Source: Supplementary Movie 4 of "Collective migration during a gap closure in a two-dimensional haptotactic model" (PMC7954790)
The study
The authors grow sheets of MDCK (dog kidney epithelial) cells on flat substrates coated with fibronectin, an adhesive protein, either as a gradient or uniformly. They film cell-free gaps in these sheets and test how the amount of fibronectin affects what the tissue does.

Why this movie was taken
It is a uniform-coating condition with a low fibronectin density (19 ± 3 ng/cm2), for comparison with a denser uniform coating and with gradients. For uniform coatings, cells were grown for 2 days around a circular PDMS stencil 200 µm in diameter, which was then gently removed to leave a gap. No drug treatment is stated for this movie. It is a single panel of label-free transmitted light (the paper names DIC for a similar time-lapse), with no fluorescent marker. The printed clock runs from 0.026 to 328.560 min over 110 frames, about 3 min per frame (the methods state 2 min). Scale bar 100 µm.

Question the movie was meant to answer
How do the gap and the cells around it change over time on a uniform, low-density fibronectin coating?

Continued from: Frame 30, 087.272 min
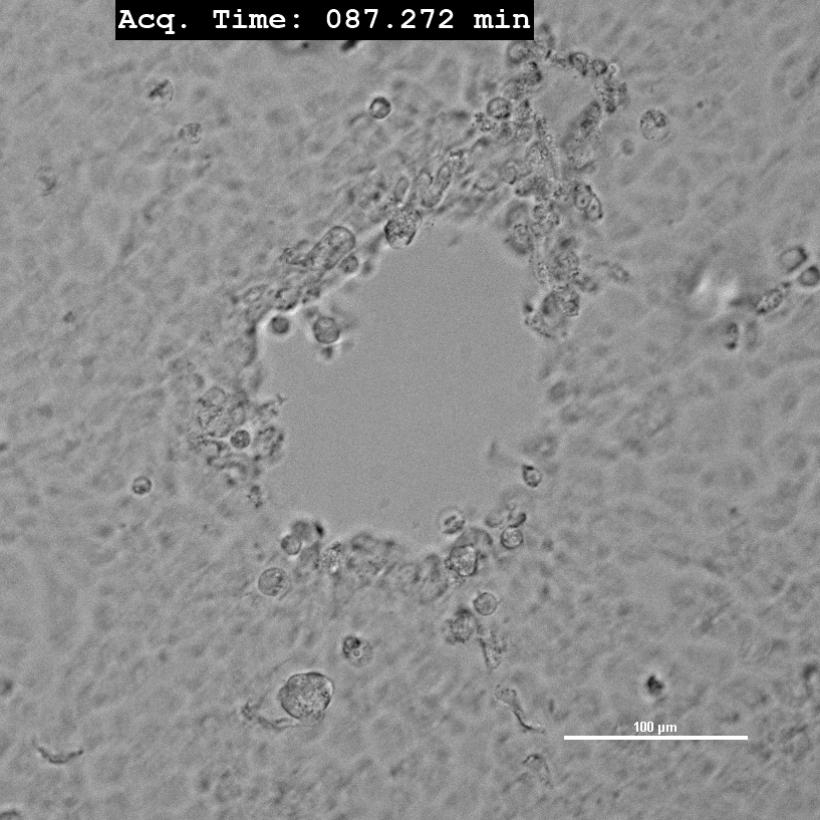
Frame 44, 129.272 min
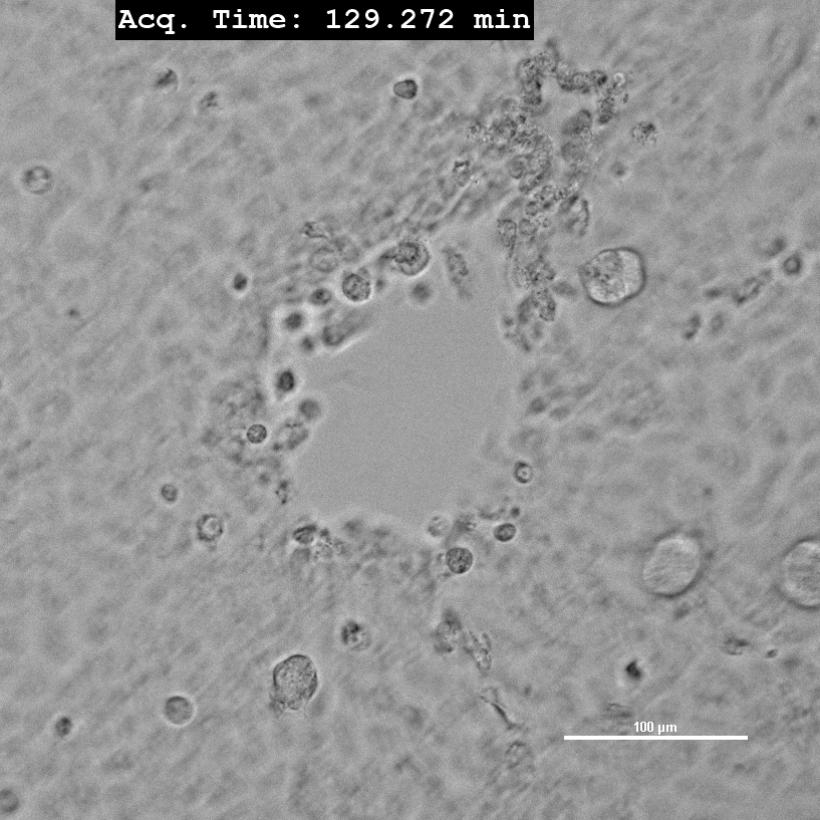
The sheet now closes the gap steadily: the opening narrows by roughly 30 µm both across and from top to bottom in 42 minutes, about 0.3–0.4 µm/min per edge. The cells behind now clearly follow. Debris resting on the sheet well behind the rim shifts about 5–15 µm toward the gap from the right, left and below, opposing directions that rule out simple stage drift. Traction on sparse fibronectin is therefore probably shared across many rows, rather than the border only stretching away from its neighbours; in other MDCK sheets, cells behind the margin are known to pull on those at the edge (PMC6110746).

The upper left advances most visibly. The cluster there elongates along the rim, and by about 114 min a smooth, straight margin cuts across the corner, consistent with a thin lamella or a taut actomyosin edge bridging it. My view that this cluster would not spread now looks doubtful, although the sheet may be advancing beneath it.

The raised patch at upper right also shrinks, its rim remaining crowded. The large bodies over the right-hand sheet drift and tumble, so they are probably loose cells or clumps, not domes.

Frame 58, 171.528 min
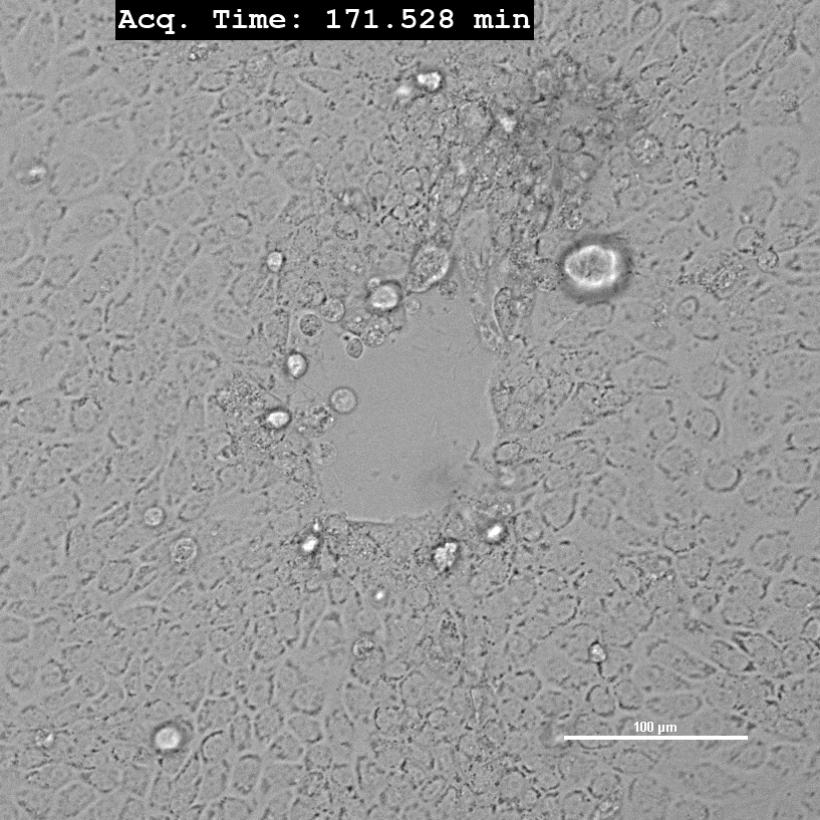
The sheet keeps closing the gap, now mainly from the right and upper left. Since a refocus at about 138 min, the right margin has advanced about 8-10 µm (roughly 0.3 µm/min) and the upper-left border cells about 10-13 µm, while the lower edge has hardly moved. Comparison with the earlier focus is uncertain.

The right front is thin, smooth and nearly unbroken, with flat cells directly behind it, as expected if lamellipodial traction is coupled to a cable or shared junctional tension. At the top, flat cytoplasm now spans the neck beside the large rounded cell, where opposing borders lie close together. The lower edge also looks thin and taut, so shape alone does not predict advance; local grip or pull from behind probably differs.

Behind the rim, the sheet is confluent, so closure does not visibly tear it. The raised patch at upper right is no longer distinct: crowded, streaked cells converge on its place, as they would if a dome had sunk into a thick, puckered area, though overlying material obscures it. The brighter rounded cells reflect focus, not new death.

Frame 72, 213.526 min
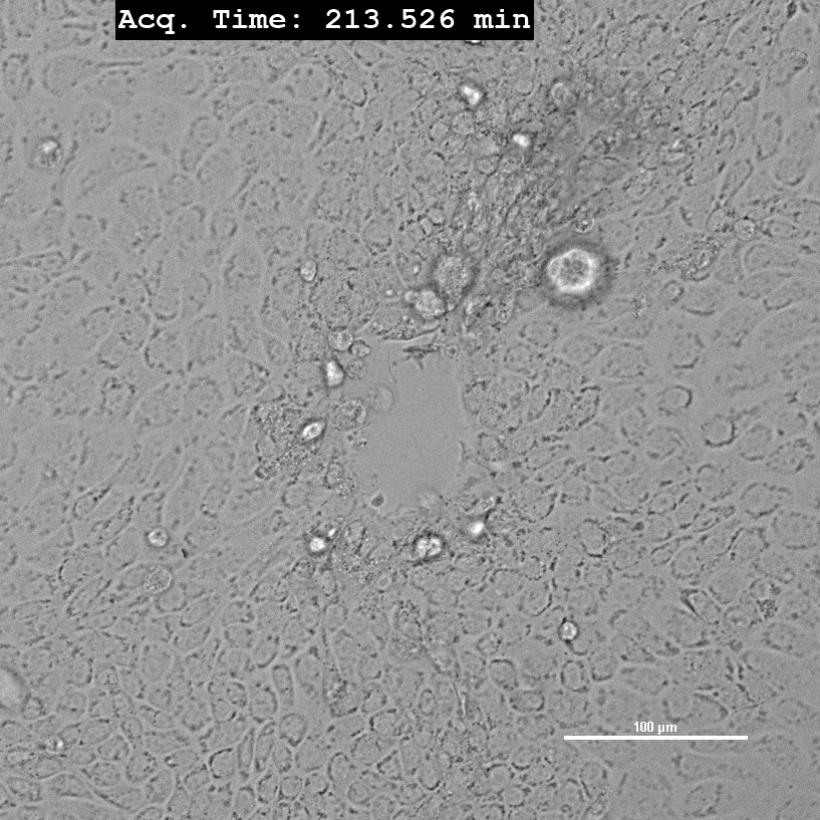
The sheet keeps closing, most quickly after about 200 min. The gap shrinks from about 95 to 55-60 µm across and loses roughly 30 µm from top to bottom in 42 minutes. The tissue behind moves with the border: rounded cells lying on the left-hand sheet shift about 20 µm inward and those to the right about 10-15 µm, which supports traction shared across rows. The lower margin, nearly stationary before, now gains around 10 µm.

At the top, the border first reshapes and then bridges. By about 186 min, a body in the upper-left cluster has elongated and sent a thin process along the rim. A smooth, curved edge then spans toward the right flank and straightens by 207 min as the neck fills with cells. Cells probably crawled out to make this contact, then tension shortened the bridge. At least part of that cluster can therefore spread, contrary to my early view that it would not. The dark, spiky material at the new top edge is debris: it drifts in as a blur at about 204–207 min and comes to rest against the border by about 210 min.

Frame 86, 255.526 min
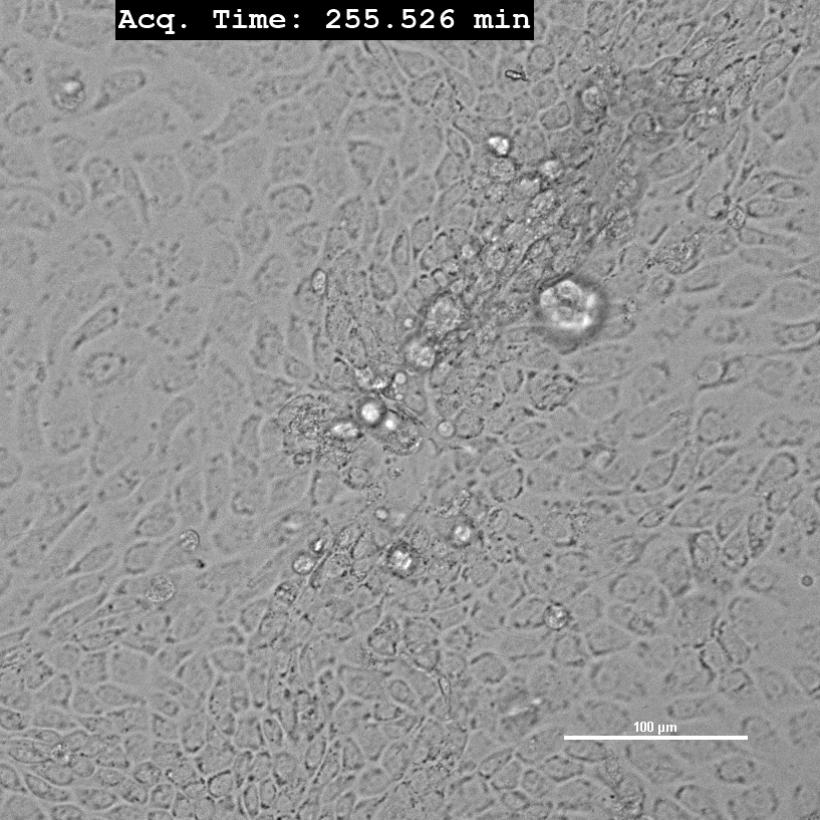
The sheet brings the gap to near closure, mostly from the top and sides. By about 240 min the opening has shrunk from roughly 55 × 80 µm to 35 × 55 µm, and now only a smooth area about 20 µm wide with indistinct edges remains. Thin lamellae may already cross it, so I cannot say whether it is sealed.

Closure is asymmetric. Rounded cells above the gap ride 20–30 µm toward it and those on the left about 15–20 µm, while those below slide sideways and the lower margin gains little. The opposing flanks converge beneath the upper bridge, so the opening shortens in a zipper-like way, as expected where neighbours are close enough to form new junctions and a curved, tense edge can help pull. Crawling probably still contributes; no actin label separates the two.

The dark spiky debris travels and turns with the upper edge, so the border cells are now carrying it, and it serves as a marker of their advance. Rounded cells gather along the closing seam, probably carried in rather than newly extruded.

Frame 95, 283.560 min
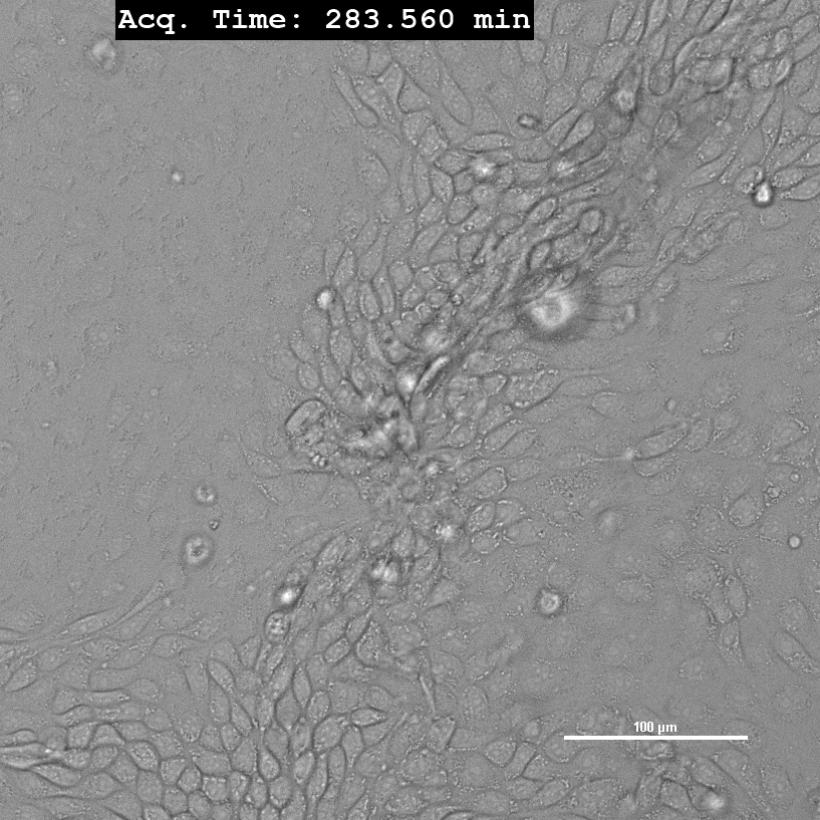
The sheet has now probably sealed the gap: the last smooth patch fills by about 265 min, and granular cytoplasm and small rounded bodies occupy its place, though I cannot see the junctions there. The tissue is still moving. Rounded cells riding above the seam travel about 15 µm toward it, while those on the left-hand sheet move 20–30 µm up and inward. Below the gap, by contrast, some slide 15–20 µm down and away, so the flow includes shear along the seam as well as convergence.

A focal change after about 265 min brings out tightly packed, elongated cells along the seam, while flatter neighbours on both sides nearly vanish without having left. The band is therefore probably taller and denser, but it may partly descend from the crowded original rim. Cells run continuously through the former raised patch at upper right, so that part of the sheet is intact. With the new focus, a narrow, bright-edged, spindle-shaped fold appears in the seam, with dark cell borders running on from its tip. It lies apart from the spiky debris and differs in direction, so it may be a crest or squeezed cell where compression between meeting borders puckers the sheet.

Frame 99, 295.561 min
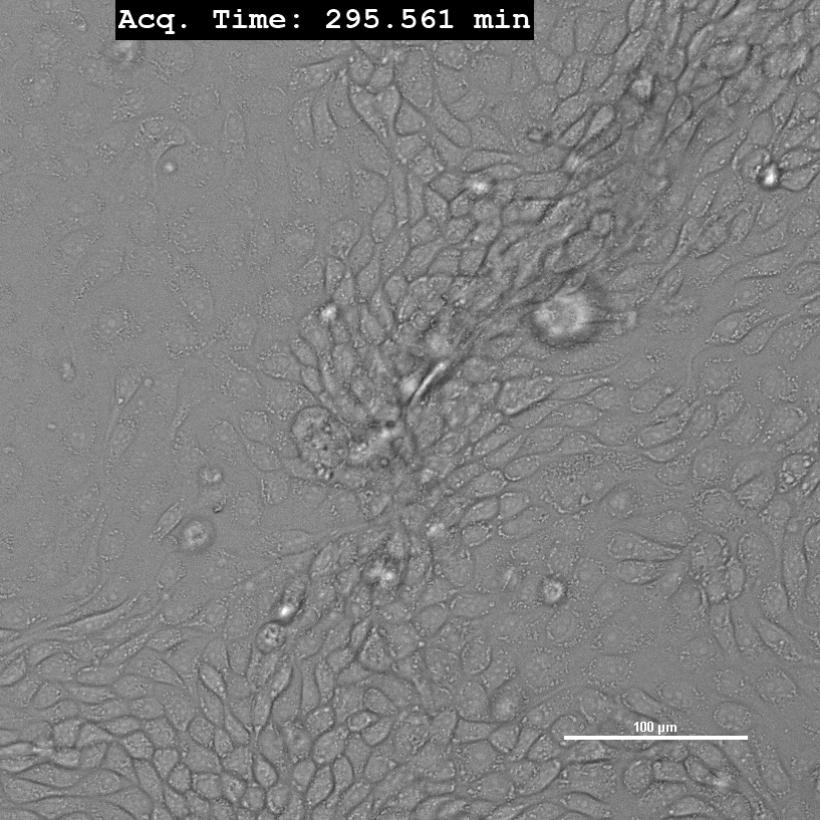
The sheet stays sealed but is not yet at rest: tissue keeps flowing and shearing along the seam after the borders have met. Rounded cells riding above the seam drop another 8–10 µm toward it, and those on the left-hand sheet move 8–11 µm up or inward. A pair below slides about 7 µm farther down and away. These speeds, roughly 0.6–0.9 µm/min, are no slower than before, so closing the gap has not switched motility off. Residual tension and continued crawling on the sparse fibronectin could both drive this.

As focus returns toward the base, flat cells become distinct on both sides again, confirming that they never left. Cells on the right are elongated and fan toward the seam, consistent with stretching or migration in that direction. No opening reappears at the gap's last position, strengthening the case for closure, although the junctions there are unresolved. The puckered fold persists, drifting a few micrometres along the seam, so any compression has not visibly relaxed.

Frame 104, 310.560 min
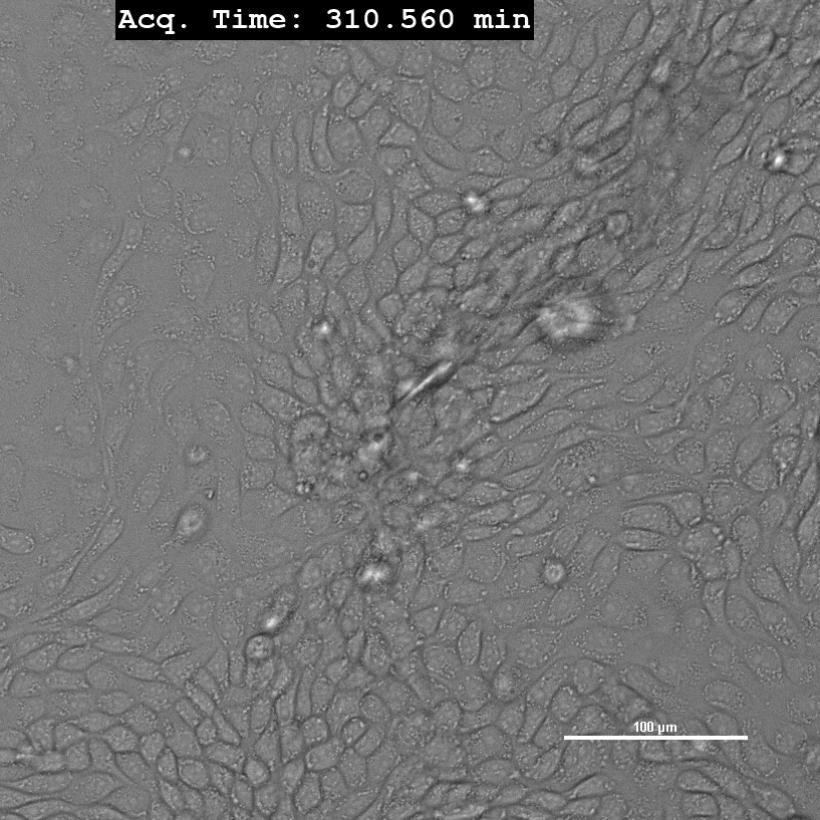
The sheet stays sealed, but its cells keep streaming in different directions, so the tissue is now rearranging more than closing. Rounded cells riding just above the seam descend another 7–9 µm, while those on the left-hand sheet rise about 7–14 µm. On the right, a rounded cell and a rosette-like group move 7–10 µm upward, and the pair below slides about 10 µm farther down and left. These opposing paths rule out stage drift. At roughly 0.5–0.9 µm/min, the flow shows no slowing, which suggests that coupled crawling persists without a free edge.

The fold at the seam tilts flatter and looks longer. Tissues sliding past each other could turn and stretch it, but the apparent lengthening comes abruptly as its outline merges with bright material beside it, so length alone does not show shear or compression.

The large granular body left of the seam loses its round outline, perhaps flattening or breaking up, though a basal focus shift probably contributes, as it does to the clearer flat cells at upper left.

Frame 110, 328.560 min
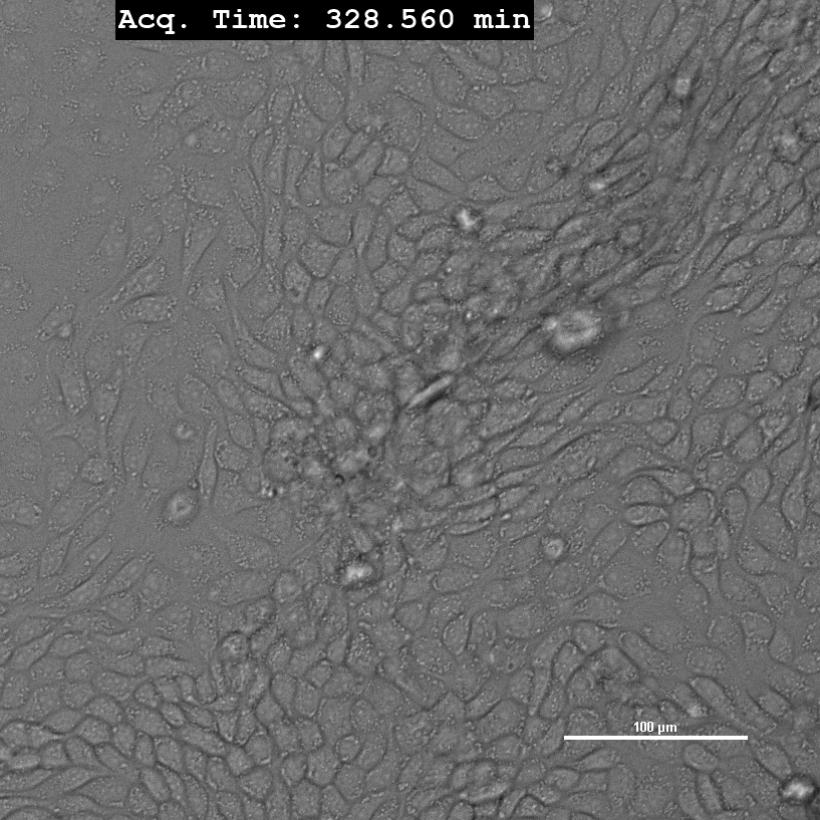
The sheet stays sealed through the end of the movie, but its cells keep flowing. Rounded cells above the seam descend 10–14 µm in 18 minutes while one on the right-hand sheet rises about 13 µm, so tissue still converges from above and from the right. Granular cells at the lower left of the seam shift 15–20 µm leftward, and rounded cells farther left move 10–15 µm up and outward. Part of the incoming tissue is therefore probably escaping sideways, rather than only piling up. At roughly 0.5–1 µm/min, the flow if anything quickens, and long cells right of the seam remain aligned with it, consistent with coupled crawling under tension.

The fold persists and looks shorter, about 30 µm, though shifting focus and contrast affect its apparent length. Overall, sparse fibronectin did not prevent closure: the border crept inward from the start, and movement shared across rows later carried it shut.

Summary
MDCK cells close gaps by coupling integrin-based crawling on fibronectin to junctional and actomyosin tension. Here the sheet closes its gap gradually, with no real stall: the opening narrows from about 200 µm across to 188 at 21 min, some 180 at 33 min and about 170 at 60 min, or 0.2–0.3 µm/min per edge. Steps of three minutes are too short to show this. Early on, the borders advance faster than the sheet far behind them; after about an hour rows well behind the rim are drawn in too, and the edges move at 0.3–0.5 µm/min. The gap is about 95 µm wide at 171 min and 55–60 µm at 213 min, and its last smooth patch fills by about 265 min. Cells then keep streaming at roughly 0.5–1 µm/min to the end. Two areas beside the gap are probably raised domes of the sheet: one settles within 9 min, and the other shrinks into a crowded band by about 171 min. The thin flap on the left rim, the flake in the notch and the dark splinters are loose material, so they say nothing about adhesion.

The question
The movie answers the descriptive question clearly: on sparse, uniform fibronectin the sheet closes a roughly 200 µm gap in about 4.4 h, unevenly but continuously. The frames at 0, 33, 60, 171, 255 and 328 min show this. It answers only partly how the cells do it: border cells flatten, some extend thin lamellae, others form taut arcs, and rear rows follow, but actin, junctions and forces are unlabelled. Keratinocyte sheets pulling over truly non-adhesive gaps closed 100 µm holes but not 200 µm ones (PMC4309897), so these cells probably find, or make, some usable matrix. In the paper's dense-coating movie (about 1 µg/cm2), a gap of similar size, if its scale bar is also 100 µm, is shut by about 3 h. That fits slower closure on sparse fibronectin, but it is one gap each. Focus shifts leave edge positions uncertain by several micrometres, and the domes and debris may have affected the course.

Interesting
First, closure begins near the border and draws in distant rows only after about an hour. Tension may need time to spread through the sheet, or cells to deposit their own matrix and gain grip. The order is fairly well supported, its cause a guess. Fibronectin staining over time, fibronectin knockdown and traction microscopy would test this.

Second, tissue keeps streaming after sealing, somewhat faster than during closure, with elongated cells aligned between the closed gap and the former raised patch at 328 min. Residual tension or persistent coupled crawling could drive it. Continued motion is well supported, the driver is not. Velocity mapping in sheets with and without gaps, laser ablation and Rac or myosin inhibition could separate these.

Third, raised patches beside the gap flatten or shrink as the sheet moves. Fluid may leak from beneath domes once the sheet is opened, or the spare tissue may be pulled flat. My confidence is moderate that they are domes, because nucleated layers are seen there at one focus and blur at another, and low about the cause. Confocal side views, a fluid-phase dye and blocking ion pumping would test it.

